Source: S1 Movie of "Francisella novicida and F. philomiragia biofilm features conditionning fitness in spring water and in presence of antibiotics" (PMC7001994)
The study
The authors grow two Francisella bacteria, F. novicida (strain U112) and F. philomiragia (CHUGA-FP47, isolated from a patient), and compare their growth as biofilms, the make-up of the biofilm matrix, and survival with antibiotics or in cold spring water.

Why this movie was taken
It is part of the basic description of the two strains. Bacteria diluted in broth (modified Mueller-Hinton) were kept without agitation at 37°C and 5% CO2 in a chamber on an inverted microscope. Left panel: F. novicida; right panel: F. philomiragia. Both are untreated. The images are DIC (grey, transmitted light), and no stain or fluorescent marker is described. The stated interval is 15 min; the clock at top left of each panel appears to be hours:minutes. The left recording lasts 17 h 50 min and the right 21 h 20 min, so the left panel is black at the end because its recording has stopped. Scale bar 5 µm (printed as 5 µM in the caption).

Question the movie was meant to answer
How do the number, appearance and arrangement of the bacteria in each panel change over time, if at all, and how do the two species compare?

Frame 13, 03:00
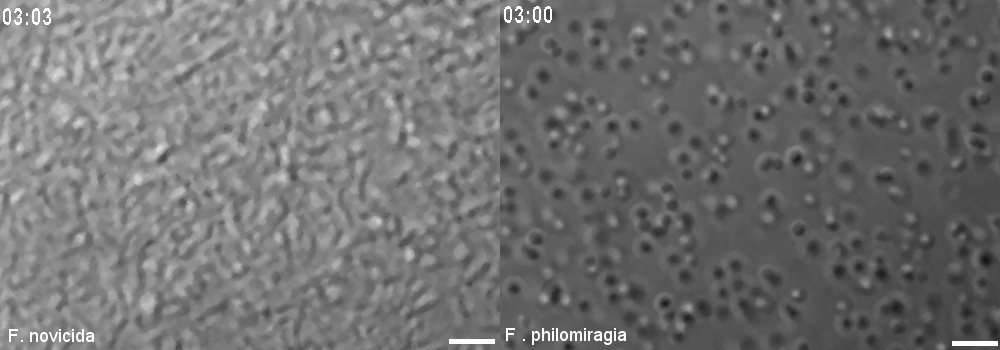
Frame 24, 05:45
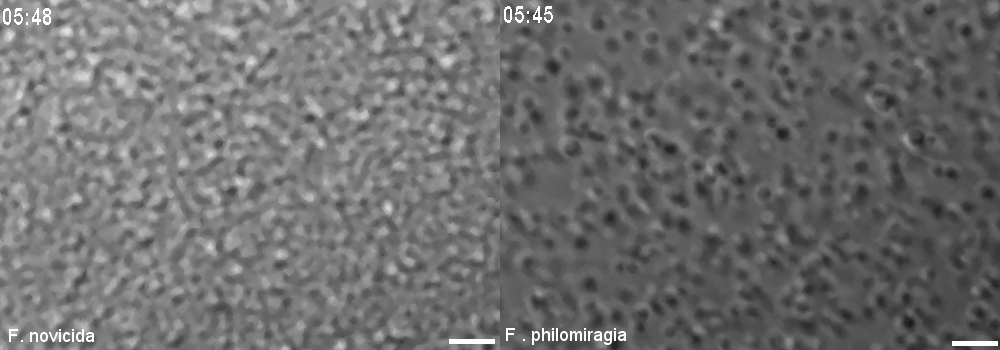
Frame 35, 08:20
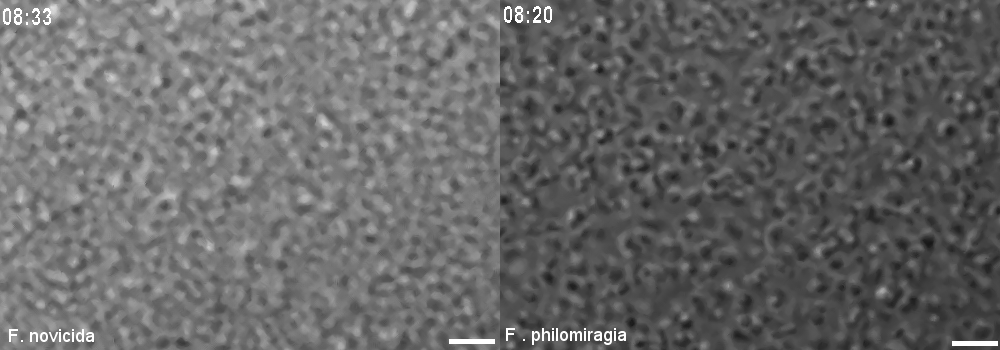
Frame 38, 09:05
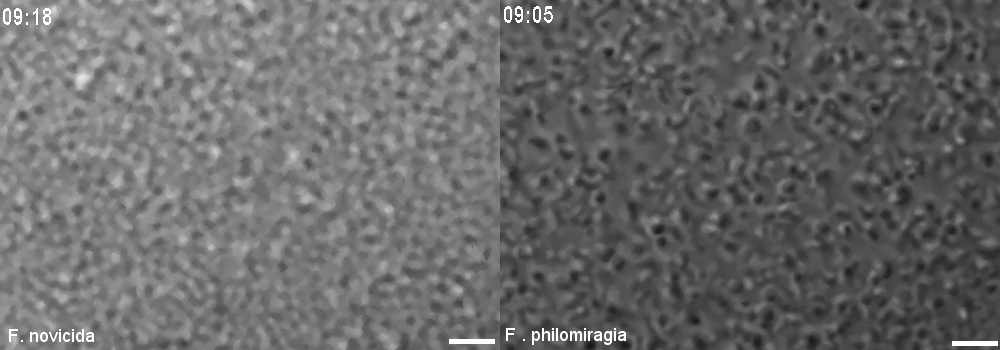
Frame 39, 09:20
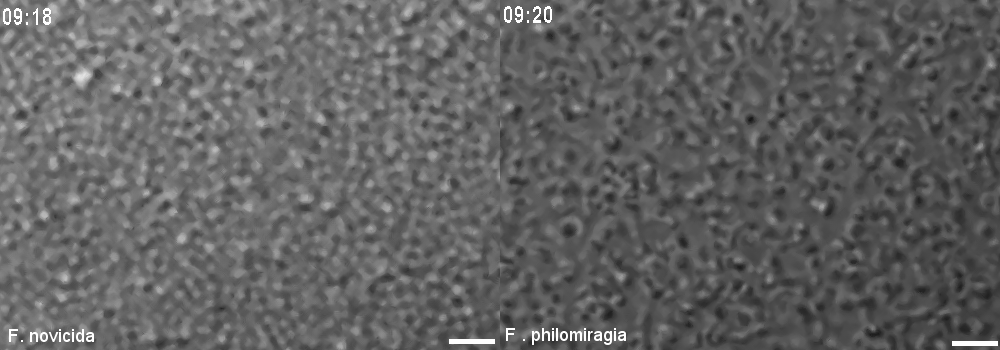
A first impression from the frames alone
F. novicida sheet closes about three hours before it freezes, then keeps its pattern for over ten hours. Seen: the surface is nearly closed at 03:03, yet the pattern is partly renewed between views until about 04:00. It becomes stable by about 06:00, and much of it remains recognisable to 16:48. It shifts as a whole with field drift, so it is not an optical mark. Inference: coverage and immobilisation are separate steps, so something beyond contact may lock the cells. Candidates are delayed matrix or DNA release, growth arrest in the basal layer, or jamming as packing tightens. A basal layer that stops dividing early could contribute to drug tolerance.

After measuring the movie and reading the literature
Francisella sheet keeps rearranging, then holds still
In the one field filmed, a layer of Francisella novicida covers the view by about three hours, keeps changing its fine pattern for another two to three hours, and then holds much the same pattern for over ten hours; slower growth is the likeliest cause but was not tested.

The cause cannot be settled here: there is one field, with no depth information, growth marker, matrix stain or replicate. The observation itself holds.

F. novicida attaches early, grows as chains and small colonies, and covers the field by about 03:00 (textured area 0.98-0.99 at 03:03-03:18). For about another hour, views 15 min apart correlate at only 0.44-0.50. Turnover then fades, and from 06:03 neighbours begin at about 0.87. From frame 25 on, 44 of 44 neighbouring pairs stay at 0.68 or above, against none of 84 F. philomiragia pairs reaching 0.15. The final view at 16:48 keeps recognisable texture from 07:18 in 32 of 32 tiles, from 05:48 in 24 of 32, and from 05:18 in only 10 of 32. The pattern moves with the field, so it is not an optical mark. It is recognisable rather than identical (whole-field r 0.30 from 05:48, 0.53 from 07:18).

Two parts of the first reading need narrowing. The change is gradual over about 04:00-06:00, not a sudden freeze. And 'immobilisation' is not seen: cells were attached well before closure (0.55-0.65 per view). What is lost is rearrangement.

I favour slowing growth at the imaged level (about 50%, inferred). Attached colonies enlarge in place, textured area doubles in about 35 min, and displacement falls gradually after closure. The paper's own Discussion raises slow growth from oxygen limitation in static culture, and inner growth arrest is reproduced in a simulation. Against this, the newly closed sheet turns over rather more than open colonies (tile r 0.48-0.56 against 0.63-0.69), so growth alone is not shown to suffice, and the paper reports continued proliferation over 24 h.

Imaging height is the main rival (about 25%). The plane shown is not stated. At 05:18-05:48 the 30-min correlation dips and jumps across all quadrants, exactly where tile survival rises. Slowing had started earlier, however. Late matrix release is less supported: sugar matrix is stained at 2 and 4 h in the paper's floating biofilm, and no hourly staining exists. Clock irregularities make intervals soft.

The paper reports growth and coverage, and its stills stop at 05:18. It does not describe or plot the persistence, and my searches found no Francisella report of it. This is a measured detail of probably ordinary biofilm behaviour. The drug-tolerance link is untested.

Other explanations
1. Change of imaging height or of overlying cells: about 25% as main cause, probably a contributor. For: dip then jump at frames 20-24 in all quadrants; few tiles survive from frame 22 (10 of 32) but most from frame 24 (24 of 32); texture width 3.80 to 4.23 px from frame 18 to 24; displayed plane not stated. Against: slowing began by frames 17-21 without a brightness step; 15-min r stays 0.71-0.87 across frames 21-26; blur does not make early frames match later ones (a weak test because blur does not mimic a DIC height change); the sharpness step at 38-39 still gives 0.87.
2. Jamming with tighter packing: about 10% alone, compatible with slow growth. For: falling displacement. Against: continued division would keep renewing a jammed layer unless daughters leave the plane. The opened glass study concerns swimming cells.
3. Delayed matrix or DNA release: about 10%. For: 24 h biofilm is dispersed by DNase and other enzymes; DITO shows scattered DNA spots at 24 h. Against: attachment precedes closure; ConA sugar is already present at 2 and 4 h (floating biofilm); in Fig 6B the F. novicida transmission pattern still looks like a dense sheet after 1 h DNase (no motion measured). No hourly staining exists.
4. Optical mark, compression or repeated frames: below 2%.
5. Remaining about 3%: cell rounding or death alone.

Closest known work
Nearest opened: PMC7001994 (source; Results, Methods, Discussion read): same movie, growth and coverage reported, slow growth under static conditions suggested. Left as new: the timed loss of texture turnover and its 10-h persistence in one field.
PMC11285826 (opened in passages): simulation where nutrient depletion arrests inner growth. Same expected cause; not Francisella, no texture timing.
PMC11238424 (opened in passages): growing motile E. coli become glassy in two steps. Same: slowing with density. Differs: swimmers, perfused 2D well.
PMC6706388 and PMC3963990, both opened in passages: Francisella biofilms including F. novicida by stain and confocal; no live turnover found in those passages.
Abstract only, not opened: PMC9468548 (slowed division in C. glutamicum biofilm), PMC9616909 (label-free live imaging of early biofilm).

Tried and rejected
Fixed optical pattern. Copied blocks. Blur as the reason early frames fail to match later ones (no gain, weak test). One abrupt reset between two frames (15-min r never below 0.71 from frame 21 to 26). A different field after frame 8 (same field shifted 44,65 px, r 0.47). Simple local sliding as all of the renewal (tile tracking raises r only to about 0.5-0.6). Regional differences in timing (none clear). My earlier statement that the closed sheet renews no faster than open colonies: withdrawn, since tile r is lower after closure. Searches in checks were mostly unrelated.

